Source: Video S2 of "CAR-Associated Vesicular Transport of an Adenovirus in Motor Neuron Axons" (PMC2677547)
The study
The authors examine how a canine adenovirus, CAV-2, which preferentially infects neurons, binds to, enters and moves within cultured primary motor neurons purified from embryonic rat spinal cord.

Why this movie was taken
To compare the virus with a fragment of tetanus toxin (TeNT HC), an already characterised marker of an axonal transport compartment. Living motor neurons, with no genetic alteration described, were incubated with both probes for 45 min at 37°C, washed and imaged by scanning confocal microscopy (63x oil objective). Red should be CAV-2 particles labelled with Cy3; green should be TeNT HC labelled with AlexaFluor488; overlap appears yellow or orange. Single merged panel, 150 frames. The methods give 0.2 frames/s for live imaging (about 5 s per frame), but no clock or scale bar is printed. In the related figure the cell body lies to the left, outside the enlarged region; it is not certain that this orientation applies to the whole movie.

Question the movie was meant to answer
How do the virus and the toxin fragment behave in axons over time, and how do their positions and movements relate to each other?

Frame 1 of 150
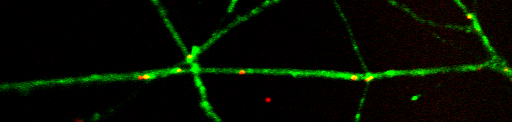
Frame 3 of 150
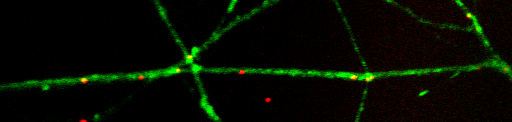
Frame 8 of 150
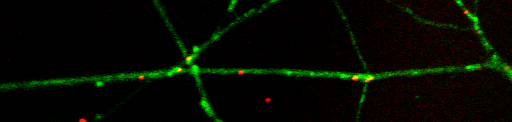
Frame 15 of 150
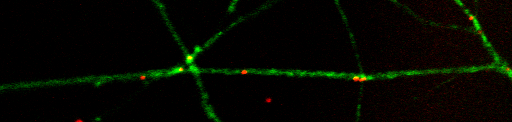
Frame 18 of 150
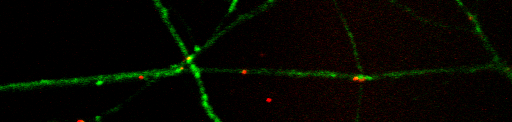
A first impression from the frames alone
Long-parked viruses sit mostly where neurites touch or cross. Seen: most long-parked CAV-2 particles lie at contacts. Two are at the left junction, two at the middle crossing, one starts near where the fine lower-left process meets the main neurite, and one is near the side-process branch point. The virus between the junctions is the clear exception. Known: CAV-2 binds CAR, an adhesion molecule that can bind homophilically between cells. Inference: neurite contacts may concentrate CAR or trap surface virus, making a parked pool distinct from the transported one. Numbers are small, and contacts also offer more membrane and thicker labelled volume.

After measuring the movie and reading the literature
Parked viruses near neurite crossings: suggestive, not established
In one field of motor neuron processes, five of six long-parked adenovirus spots sit within 12 pixels of a crossing or branch, but this comes down to three of four places, which is not clearly more than chance, and at least four travelling viruses went through a crossing without a long stop while one stayed for minutes.

What could not be tested comes first: there is no CAR stain, no surface-virus stain and no second field with labelled neurites, so the proposed cause is untested and every count comes from one field.

The first reader noticed that CAV-2 particles which stay put seem to gather where neurites touch, and proposed that CAR-rich contacts trap a parked pool distinct from the transported one.

The observation is partly right. Six on-neurite particles persist for nearly the whole movie. Five of six lie within 12 px of a contact or branch; the sixth is 47 px away. Particle-level tests are nominally significant within 12 px with hand-marked contacts (p = 0.007-0.025) and with automatically found ones (p = 0.009-0.035). But four of the six form two close pairs. Counted as sites it is three of four, p = 0.06-0.16 within 12 px, though 0.03-0.06 within 8 px. With automated contacts only three of six particles lie within 8 px (p = 0.10-0.20). The first reader's fine-process example starts about 16 px from the merge and wanders.

Other evidence goes against a general preference. Shorter pauses do not favour contacts (20% of paused against 27% of moving detections). At least four fast runs along the main neurite cross the left junction without a long stop. In Video S1 viruses park throughout with no visible crossing, although it lacks a neurite marker.

One visitor did stop. It arrived along the fine process, stayed near the left junction for about 4 minutes, then its red signal shifted through the two parked positions, and a spot left along the upper right neurite. Identity at departure is inferred. So at least one long-stopped junction particle came from the moving pool; this does not exclude surface trapping of the other particles. The paper finds >75% of virus internalised by 45 min, but states no acid wash for live imaging.

The source shows this field in Fig. 3B without comment on parked positions, plots stationary tracks, and states that virus in coated pits was often at cell-to-cell contacts. Pausing at microtubule ends and stalling at branch points are known for other cargoes.

My judgement: ordinary stopped carriers in a junction-rich field, about 70%; CAR-rich trapping 15%; true crossing pause sites 10%; stuck debris 5%. Many fields, with contacts scored blind to virus and surface virus labelled, would decide it.

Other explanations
1. CAR-rich contacts hold virus at the surface (first reader), about 15%. FOR: nominal enrichment; the paper says coated pits with CAV-2 were 'often present at cell-to-cell contacts' and Fig. S1C shows a virion between two processes; no acid wash is stated for live imaging. AGAINST: no CAR or surface stain here; CAR is punctate along axons in Figs S1B and S3, not only at crossings; most virus is internal by 45 min. The single visitor shows that at least one junction resident came from the moving pool; it does not exclude trapping of the others.

2. Crossings are true transport pause sites, about 10%. FOR: 1 visitor stopped about 4 min; axonal cargo pauses at microtubule ends in another system. AGAINST: at least 4 main-neurite runs crossed without a long stop; shorter pauses do not favour contacts.

3. Debris or virus stuck to glass under the crossing, about 5%. FOR: one off-cell particle exists. AGAINST: it has no green excess (-0.1) while P1-P6 have 28-104, a weak test because control neurite points score 24 (far) and 52 (near contacts); P1, P2, P3, P5 and P6 move several px after drift correction, but P4 moves under 3 px.

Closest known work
Nearest: PMC2677547 (source; opened). Same virus and neurons; CAR binding, virus in coated pits often at cell contacts, stopped and resuming carriers. Left as new: only a one-field, statistically weak count of long-parked particles near crossings, and one long stop there.

PMC7873188 (opened): synaptic vesicle precursors in C. elegans motor neurons pause at microtubule ends. Same: location-specific pausing. Differs: cargo, organism, no crossings.

PMC6134038 (opened): miR-124 and stalled mitochondria at branch points and growth cones of cultured motor neurons. Same: stalling at branch points. Differs: not virus.

PMC7287018 (opened): CAR map in adult mouse brain; notes little is known of CAR density along axons, and cites Patzke et al. 2010 on homophilic CAR binding, which could not be opened.

PMC6494904 (abstract only): CAR and synaptic transmission.

My searches returned no map of parked adenovirus against neurite crossings.

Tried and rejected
Green excess as proof that parked virus sits in TeNT HC carriers: rejected, since control points near contacts are also high (52 +/- 42 SD, n=6). Ten-track parked set: 7 of 10 within 12 px, p = 0.006-0.030, but it mixes moving, edge and dim tracks. Hand-marked contacts as the only null: replaced by an automated check, which weakened the 8 px result. Video S1 as a contact test: no neurite label.

